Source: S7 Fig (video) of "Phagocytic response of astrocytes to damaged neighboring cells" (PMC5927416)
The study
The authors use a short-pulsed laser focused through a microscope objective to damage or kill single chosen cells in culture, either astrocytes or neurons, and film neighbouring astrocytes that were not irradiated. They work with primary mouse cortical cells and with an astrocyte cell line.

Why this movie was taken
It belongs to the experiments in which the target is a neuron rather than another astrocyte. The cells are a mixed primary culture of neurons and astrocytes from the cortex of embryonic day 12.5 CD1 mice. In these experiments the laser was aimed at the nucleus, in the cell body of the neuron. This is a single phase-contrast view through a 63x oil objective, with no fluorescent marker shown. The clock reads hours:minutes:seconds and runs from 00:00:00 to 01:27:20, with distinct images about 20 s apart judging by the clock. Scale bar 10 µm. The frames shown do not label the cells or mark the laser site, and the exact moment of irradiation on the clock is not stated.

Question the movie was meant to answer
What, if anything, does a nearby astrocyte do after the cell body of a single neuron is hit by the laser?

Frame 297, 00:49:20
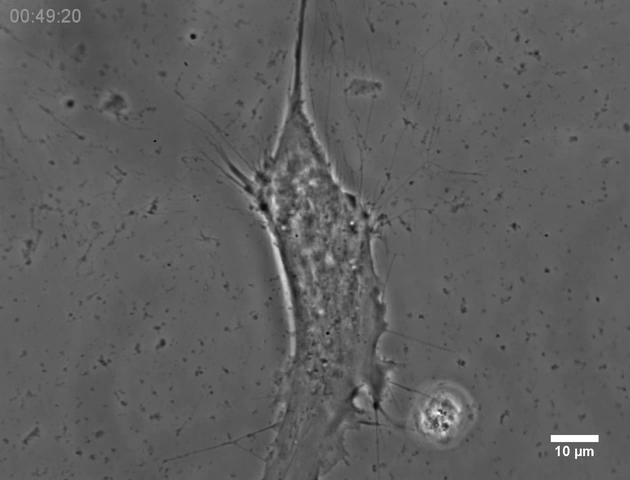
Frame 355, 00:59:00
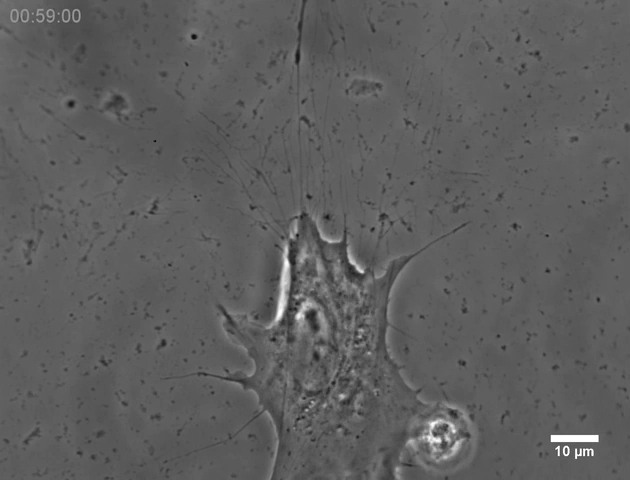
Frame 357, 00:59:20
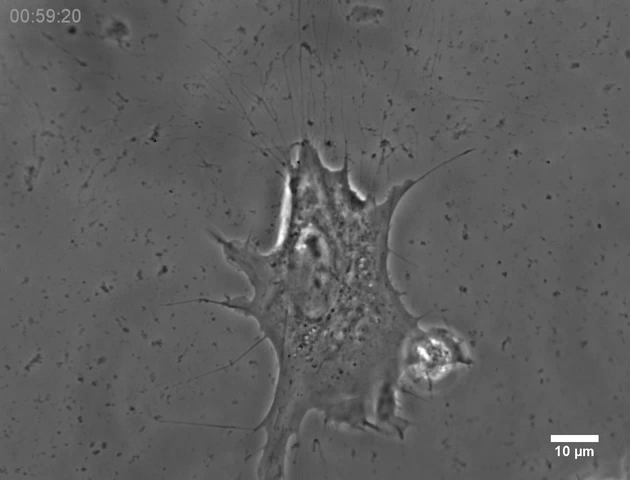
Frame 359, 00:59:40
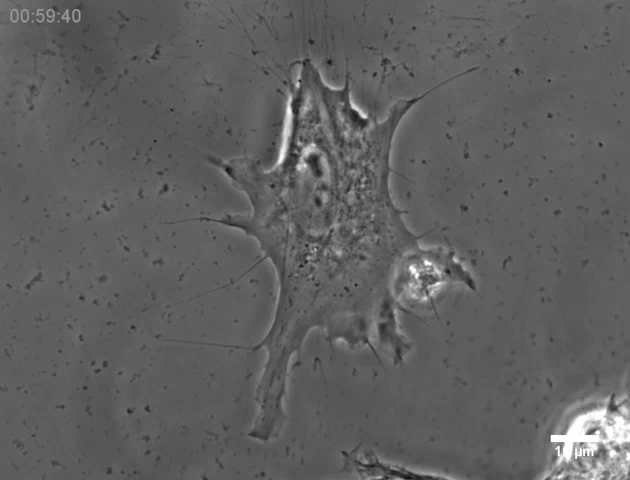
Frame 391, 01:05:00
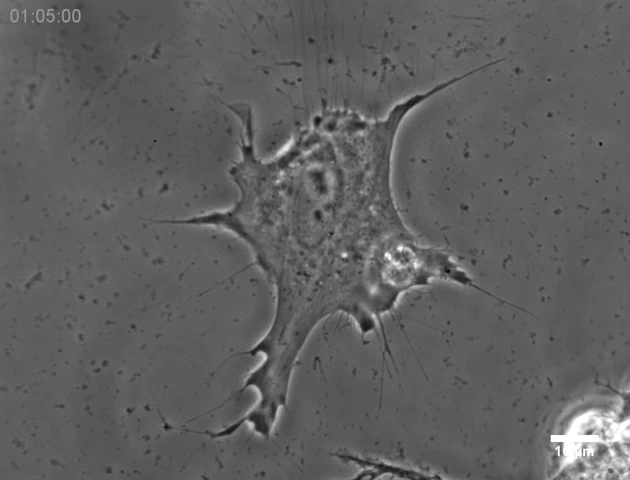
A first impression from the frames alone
Push, then fast local haul: the astrocyte moves an adherent corpse while its own nucleus stays put. Seen: the corpse first shifts about 3 µm outward, then along the cell, then inward at about 2 µm per 20 s at its fastest, and nearly stalls by 01:01:30. The nucleus does not move during the fast steps. Inference: outward movement suggests actin pushing against the body before adhesions engage, and the burst suggests a clutch coupling the corpse to inward actin flow. The speed, about 6 µm per min, together with the sudden start and stop is a measurable mechanical signature.

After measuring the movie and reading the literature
Dead neuron carried outward, then drawn in fast
In the one neuron-corpse movie available, a dead neuron touched by an astrocyte moved several micrometres outward with the cell's advancing edge and was then drawn about 12 micrometres inward within four minutes while the astrocyte's nucleus moved less than 2, resembling the way cells carry attached beads back over their moving front.

An astrocyte that reaches a laser-killed neuron has to get a round body several micrometres across onto its own surface. The reader claimed that it first pushes the corpse outward, then hauls it in fast while its nucleus stays put. This rests on one event, and the proposed force and clutch cannot be tested in phase contrast.

The motion is real. The stage moved twice during the haul, by 73 and 81 px, so raw positions mislead. After debris correction the corpse has little net motion to frame 339, moves 3.3 µm outward, then 3.6 µm along the cell by frame 351, and reverses. It runs inward at 5-7 µm/min for about 100 s, then slows to 1.45 and 0.5 µm/min. A partly independent halo tracker gives nearly the same path, with a 1 µm disagreement at frame 343. Reversal precedes the stage moves, and an earlier 104 px move left the corpse in place. The nucleus moves about 1 µm in the fast phase, along another axis.

Three details change. Images are 10 s apart. The nucleus is not still in the outward phase; it travels down the cell as the rear retracts. The stop is a decay, not sudden.

The best reading, about 65%, is carriage on a lamella that advances and then turns back. Contact preceded the outward move, and the corpse moves with a broad advancing sheet. At 350-354 the edge folds back and a margin appears beyond the corpse; this wedge stays fixed while the corpse leaves it. Lamella texture flows inward at 2.6-3.2 and then 1.2-1.3 µm/min, close to the corpse only in the slow phase. In the fastest phase it does not match in speed or direction, and mid-cell texture then drifts 1.2-1.3 µm/min along the cell axis. Recoil or a target-specific pull therefore remains open.

Of five other movies, one (S2) shows a fast inward haul: an astrocyte corpse drawn about 19 µm by frame 483, mostly in one 12.6 µm jump along a thin process, with no outward phase. The outward step was seen in none, though four were judged only from spaced frames.

Fig 12 shows before and after; for a neurite the text mentions pulling. No speed or outward step was found in the passages read. Astrocytes gathering corpses is published (PMC3312890), and so is rearward bead transport at 2.8 µm/min, sometimes above 6, slowing farther in (PMC5299216). What is left as new is a measured single example, on a clock that may not match the figure's times.

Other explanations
These overlap, so the figures do not add to 100%.
1. Active push before adhesions engage (the reader's version), about 15%. For: outward motion is real and precedes the haul. Against: contact preceded it, and the corpse moves with an advancing sheet. Pushing and carrying cannot be separated without force or fluorescence.
2. Recoil of a tether or stretched lamella, about 35% as a contributor to the fastest phase. For: that phase exceeds measured lamella flow, and S2 shows a 12.6 µm jump between frames 467 and 469. Against: in the main movie the burst lasts about 100 s with a smooth decay.
3. Forward surge of the cell after its long rear process gives way (about frames 331-335), likely contributor to the outward leg: the nucleus moves down in the same minutes. Does not explain the inward leg.
4. Stage or fluid jolt, under 3%: reversal precedes it and the earlier stage move had no effect. The control is before contact, so it does not test a corpse lifted by the cell.
5. Tracking artefact or corpse rolling, under 5% for the whole path; single steps near 340-344 may be rolling or shape change.

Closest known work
Nearest for the biology: PMC3312890 (passages opened): astrocyte processes adhere to dead cells and gather them closer to the cell body, then engulf. Same: astrocytes gather whole corpses. Differs: scratch injury, free-floating corpses; no speed, reversal or nuclear reference in the passages read.
Nearest for the mechanics: PMC5299216 (passages opened): beads attached to the lamellipodium edge of Swiss 3T3 fibroblasts move rearward at 46.6 ± 23.3 nm/s (2.8 µm/min), a minority above 100 nm/s (6 µm/min), at actin-flow speed; flow slows in the lamellum. Differs: 1 µm bead, fibroblast, actin measured.
Left as new: a measured track of a whole neuron corpse on an astrocyte, with a short outward leg first, in one event.
Abstract only, not opened: PMC3029235, protrusive response of neutrophils to zymosan; PMC7262594, lamellipodial phagocytosis by fly macrophages.

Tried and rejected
Single long-range debris registration failed after frame 357 and was replaced by chained registration across two stage moves. Automated lower-edge detection failed, running into the frame bottom, so edge speed is by eye only. Bright-spot tracking in S2 hopped between spots and was replaced by centroid plus mask. Frame blending or duplication was tested and rejected. The clock was not read between S2 frames 467 and 469, so a time gap is not excluded. Not done, no calls left: nucleus track in S2, tracks in S1, S3, S4 and S5, remaining figures.

